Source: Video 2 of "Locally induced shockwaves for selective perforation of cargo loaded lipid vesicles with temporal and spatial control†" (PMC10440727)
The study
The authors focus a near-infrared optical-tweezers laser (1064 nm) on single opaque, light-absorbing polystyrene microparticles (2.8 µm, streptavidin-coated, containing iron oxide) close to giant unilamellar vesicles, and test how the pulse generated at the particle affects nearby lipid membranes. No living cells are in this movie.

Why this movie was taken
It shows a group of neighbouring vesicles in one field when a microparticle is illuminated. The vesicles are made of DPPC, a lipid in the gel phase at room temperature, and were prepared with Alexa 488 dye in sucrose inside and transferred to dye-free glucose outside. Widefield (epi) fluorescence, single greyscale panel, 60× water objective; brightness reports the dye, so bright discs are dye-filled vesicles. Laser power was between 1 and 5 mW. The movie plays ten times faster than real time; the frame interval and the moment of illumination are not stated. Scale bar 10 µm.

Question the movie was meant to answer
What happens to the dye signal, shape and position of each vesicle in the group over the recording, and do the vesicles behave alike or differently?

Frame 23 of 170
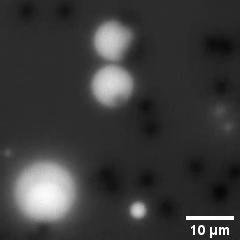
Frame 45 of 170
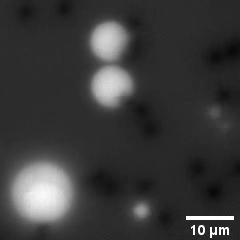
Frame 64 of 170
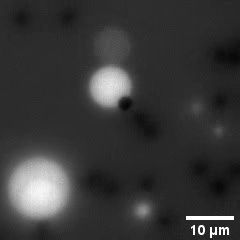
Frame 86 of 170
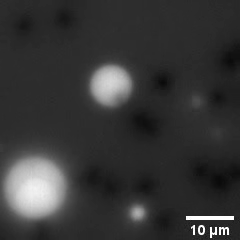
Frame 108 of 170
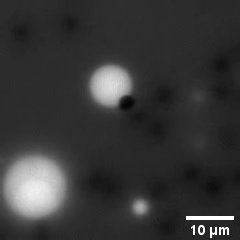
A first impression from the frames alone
The vesicle that breaches is not the one with the sharp bead at its rim. Seen: the upper vesicle loses nearly 40% of its dye between frames 59 and 60 and about 80% by frame 64. A sharply focused bead rests at the lower vesicle's rim in frames 58-64, yet that vesicle keeps its dye. The beads beside the upper vesicle are blurred, so they lie at another height, and they vanish as it leaks. Inference: optical contact and a touching leaking neighbour are not enough to open a DPPC shell. Either the pulse came from an out-of-focus bead (laser focus and image plane differ), or shells differ in strength because of gel-phase grain boundaries or other defects. The second reading would make breach a property of the vesicle as well as of distance.

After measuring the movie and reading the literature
The laser hit the upper vesicle's blurred bead
In the one event filmed, only the upper of two neighbouring vesicles lost its dye; the authors' own figure marks the laser beside that vesicle, on a blurred bead, so the sharp bead on the lower vesicle was most likely never fired.

What cannot be tested comes first: no frame-by-frame laser record is supplied, and this is one shot on one pair of vesicles.

The first reader noticed that, in a touching pair of gel-phase vesicles, the one that empties is not the one carrying the conspicuous sharp bead. The pixels bear this out. The upper vesicle holds its dye until frame 59, then falls to 0.61 at frame 60 and 0.20 at frame 64, against a scatter of 0.005. The lower vesicle is unchanged, 209.0 before and 208.4 after, although a bead stays sharp and fixed at its rim in frames 58-64. Two blurred beads beside the upper vesicle disappear between frames 59 and 61, and the upper vesicle jumps 0.8 µm relative to the lower one as leakage begins, twice any earlier step.

The reader offered two explanations: an out-of-focus bead was fired, or shells differ in strength. Figure 3a shows this very event, with the laser dot beside the upper vesicle, and its legend says only the adjacent, top vesicle is perforated. By eye, the dot lies about 1.3 µm outside the upper rim, about 5.6-5.9 µm outside the lower rim and about 12 µm from the sharp bead. It falls about 1.3 µm from one blurred bead. Fired beads leave their place in Figure 2 and in Video 3, where a bead rests at the rim for about 120 frames without opening the vesicle until it abruptly moves. So the sharp bead was most likely a bystander: sharpness shows where the camera was focused, not where the laser was aimed.

Some measurements do not fit neatly. Both blurred beads vanish though one dot is drawn, and the dot is about a bead radius from the nearer bead's darkest point. The lower vesicle's own step at that frame is marginally larger than before. The decay is not a single exponential, contrary to the paper's general statement. None of these favours firing of the sharp bead.

Shell strength is not needed. The spared vesicle was inside the paper's <7 µm range, but that is an outer limit, it was about four times farther away, and the pulse is argued to weaken with distance squared. Bead height is unknown. The shockwave as cause is the authors' conclusion and was not tested here. The lower vesicle's shift at frames 126-131 may be a failed later attempt, but has no record.

No other movie holds two vesicles, and the searches found no closer neighbour-vesicle test. The observation is real, already shown by the authors, and mainly a caution for readers of the movie.

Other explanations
(1) Shell strength (grain boundaries, defects) decided which vesicle opened: about 0.04 as the main cause. For: the lower rim was about 5.6-5.9 µm from the dot in projection, inside the paper's <7 µm range, and stayed sealed. Against: roughly four times farther than the upper rim, so about 15 times weaker under the paper's inverse-square argument; <7 µm is an outer limit, not a promise; heights unknown; 1 event. Needed test, not possible here: many vesicles at measured distances.
(2) The sharp bead was fired: about 0.02. Against: about 12 µm from the dot, and it holds its position to within about 1.5 px through frames 58-64, whereas the fired beads in Fig. 2 and Video 3 move.
(3) Leak unrelated to the laser, or a compression artefact: about 0.02. Against: abrupt onset, bead loss and displacement in the same frame, smooth decay. Laser timing by frame cannot be checked.
(4) Frames 126-131: a bead jumps from about (156,90) to (146,65) and sharpens, is back near (149,92) by frame 128, and the lower vesicle alone moves about 15 px (3 µm) left without dye loss. Possibly an unmarked later attempt. Not usable as a strength test: no laser record, and the supplement says unbound beads may be pushed away without a shockwave.

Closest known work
PMC10440727 (source, opened) is nearest: same event, same vesicle, laser position marked, selectivity stated. Left as new: only that an unfired sharp bead touches the spared vesicle, and the projected distances I read off the figure.
PMC7854711 (opened at passages): photoacoustic waves release cargo from giant vesicles; remote film source about 7 mm or more away, no single-bead targeting.
PMC13062984 (opened): a 1480 nm laser on magnetic beads inside DOPC vesicles releases calcein, while plain-polystyrene and empty controls keep it; beads inside, thermal mechanism proposed.
PMC5859178 (opened at passages): gel-phase DPPC vesicles in electroporation, more stable, folds and cracks; bears on the shell-strength rival, no shockwave or neighbour test.
PMC12183134 (abstract only): distance-dependent shockwave permeabilisation of cells near irradiated microdisks.

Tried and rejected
Dye loss in the lower vesicle while a bead was dark at its rim: none beyond shared fading. These were probably not firings, so they say nothing about strength.
Frames 126-131 as a second, failed firing: movement real, cause unknown.
Leak shape, against the paper: a single exponential misfits frames 60-99 (residual 0.013 vs 0.0038 for a double one with time constants about 1.0 and 5.4 frames), whereas the paper says DPPC leakage followed one exponential. Not pursued: compressed display movie, unstated frame interval, glare from the bright neighbour, 1 vesicle.
Video 3 bead track in a check was invalid (the search box caught the scale-bar label); redone with a tight window in a check.
Video 4 as a neighbour control: weak, since the neighbour also fell, 204 to 139, while the target fell 155 to 27, and it is a different power regime and a cell. Dropped.
Shrinkage of the upper vesicle: none clear.

